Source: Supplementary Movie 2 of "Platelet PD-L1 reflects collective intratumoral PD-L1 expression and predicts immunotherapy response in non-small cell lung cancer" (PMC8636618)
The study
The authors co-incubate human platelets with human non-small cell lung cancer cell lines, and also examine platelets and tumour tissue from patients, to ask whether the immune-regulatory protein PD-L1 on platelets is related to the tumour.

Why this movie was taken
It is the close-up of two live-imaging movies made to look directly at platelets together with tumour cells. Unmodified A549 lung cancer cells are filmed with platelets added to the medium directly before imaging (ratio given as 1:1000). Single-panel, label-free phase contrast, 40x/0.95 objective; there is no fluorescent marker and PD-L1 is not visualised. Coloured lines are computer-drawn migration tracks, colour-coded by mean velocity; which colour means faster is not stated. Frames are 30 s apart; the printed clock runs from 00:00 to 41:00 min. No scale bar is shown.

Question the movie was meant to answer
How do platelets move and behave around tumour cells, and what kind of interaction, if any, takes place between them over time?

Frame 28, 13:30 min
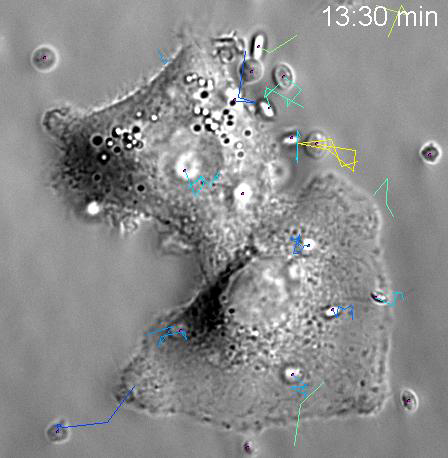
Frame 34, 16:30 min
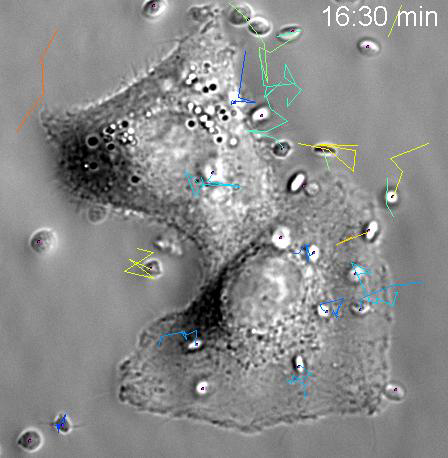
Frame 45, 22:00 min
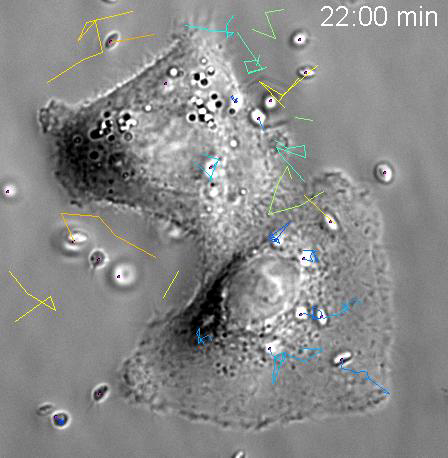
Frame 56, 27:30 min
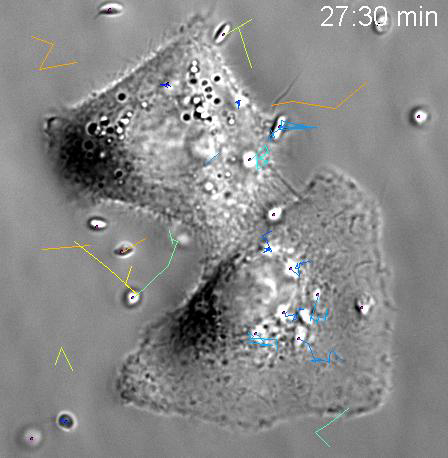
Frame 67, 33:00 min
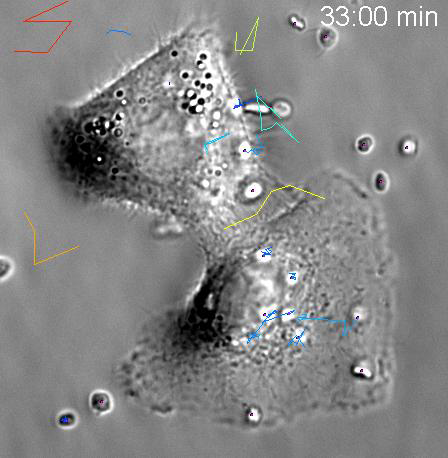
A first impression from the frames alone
The lower cell gathers surface-bound platelets toward its nucleus from two sides. Seen: one platelet enters at the outer corner by about 18:30 and creeps to the perinuclear group by 27:30, at about 1.5-2 µm/min scaled to the nucleus. Another platelet on the inner flank approaches the nucleus from the opposite side by 19:30. The outer margin hardly moves, and the platelet fixed on bare substrate does not shift. Known: receptors and beads coupled to the cortex are carried rearward by actin flow. Inference: the cell may be capping platelet-bound receptors, which would turn short edge contacts into long contact over the cell body, a plausible setting for membrane-protein exchange. The background mentions platelet movement but not collection by the tumour cell. Biased rolling, surface topography and swapped tracks remain alternatives.

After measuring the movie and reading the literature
Some stuck platelets move toward cancer cell nuclei
In one recording, all six platelets that I followed after they stuck to the thin outer skirts of two flat lung cancer cells moved inward toward the cell centre over about 7 to 25 minutes; what moved them was not tested.

The tests that would establish a mechanism are missing: there is no actin label, inhibitor, inert bead or second recording, platelets were chosen by eye, and all calls are used. What follows is a description of motion, with a cause inferred.

Movie 1 is the same recording as Movie 2 without drawn tracks, so platelets could be followed on clean frames. All six that I followed from the outer lamellae of two flat A549 cells moved inward: four on the lower cell, from 63-88 to 14-31 px from the nuclear centre in 12-25 minutes, and two on its neighbour, by 51 and 23 px. At an inferred 0.3 um/px the lower-cell rates are 0.6-1.4 um/min, below the reader's estimate. Including other sites, 9 of 10 followed platelets on five cells moved inward; one on a bottom cell stayed still. About half the cells in view were not measured, and some upper-cell tracks stay confined to its flank. The reader's 'two sides' rests on one platelet moving about 11 px, so I rate the observation partly confirmed. Identity is uncertain for a few frames in each lower-cell path; P1 was also followed automatically from 53 to 11 px.

Stage drift does not explain this: two substrate-fixed platelets moved 0.14-0.21 px/min. Two other intended controls moved and were dropped without full proof of the reason.

Lamella texture also streams inward on both cells, and riding on retrograde cortical flow is my preferred explanation, at about 0.6. Several results cut against it. Platelets outrun the texture by up to about threefold; on the lower cell the flow is established only in the outer lamella, while platelets continue further in; and the bare-substrate null is weak. Biased rolling or medium flow, and platelet crawling, therefore remain live. Four of the moves are broadly leftward, although others run upward, downward and rightward toward their own cell centres. Receptor capping and PD-L1 exchange have no direct evidence.

The source paper prints the slow tracks in Fig. 1i but, in the text read, discusses contact time, detachment and return to circulation. Supplementary Fig. 3 was read only as a partial legend. The nearest opened work shows beads carried across fibroblast lamellipodia at the speed of actin flow (PMC5299216). What remains new is the cargo and the cell: live platelets on carcinoma cells. Searches of open titles and abstracts found no earlier report. This is a modest new case of a known kind. The decisive test is platelets beside inert and ligand-coated beads on LifeAct-labelled A549 cells, with and without blocking actin flow, GPIb or integrin alpha5beta1.

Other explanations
1. Biased rolling, trapping by surface relief, or medium flow: about 0.2. For: attached platelets tumble, they outrun the texture, and P1, P2, P5 and neighbour platelet 1 all go broadly leftward; drift of free platelets was not measured. Against: P3, neighbour 2 and the right-hand object go upward, the upper-left one downward, P6 rightward, each toward its own cell centre; fixed platelets stay put.
2. Platelets crawl by themselves: about 0.12. For: speeds exceed the texture. Against: two fixed substrate platelets did not move; directions follow each cell's centre.
3. Cell body or nucleus moves instead: about 0.05 for the six. Nuclear centres were set by hand, not tracked; the lower nucleus shifted only a few px before frame 60. A larger concern for P4, P7 and the upper-left platelet (its edge also moved).
4. Swapped identities or drift: about 0.03 for the overall effect. Drift is excluded by measurement; swaps remain possible at the frames listed, least for P1 after frame 20.
Selection or survivor bias does not create the individual paths, but bars any claim about what most platelets do.

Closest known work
Nearest opened: PMC5299216 (passages). Beads bound to 3T3 lamellipodia move toward the nucleus at 46.6 +/- 23.3 nm/s (about 2.8 um/min), not significantly different from actin flow, and are slowed by actin drugs; its introduction says small surface-bound objects, including fibronectin-coated gold bound to beta-1 integrin, are carried rearward. Same: surface-bound object, path toward the nucleus. Different: inert beads, fibroblasts, faster, mechanism tested. Left as new: only the case, live platelets on A549 carcinoma cells, without mechanism.
PMC8636618 (source, opened in passages): same data; reports contact time and detachment.
PMC2518865 (abstract only): virus particles carried along HeLa protrusions. PMC2535565 (abstract only): fast lamellipodial and slow lamellar actin flow.
Searches showed no report of platelets carried this way on tumour cells; they cover open PMC titles and abstracts only.

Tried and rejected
Re-linking from tracker dots in Movie 2: picked up line vertices. Fully automatic linking in Movie 1: swamped by vesicles and texture. Seeded automatic linking: kept P1, P4, P7, part of P5 and P6; lost P2, P3, P8. Replaced by hand waypoints with local refinement, which is not blind. P4, P7 (started near the nucleus) and P8 (objects come and go) not counted. Two substrate seeds dropped after seeing they moved, without frame-by-frame proof of why. Checks returned no output and were rerun (17, 28). Neighbour platelet 1 radial figures of a check withdrawn because of misplaced y waypoints.

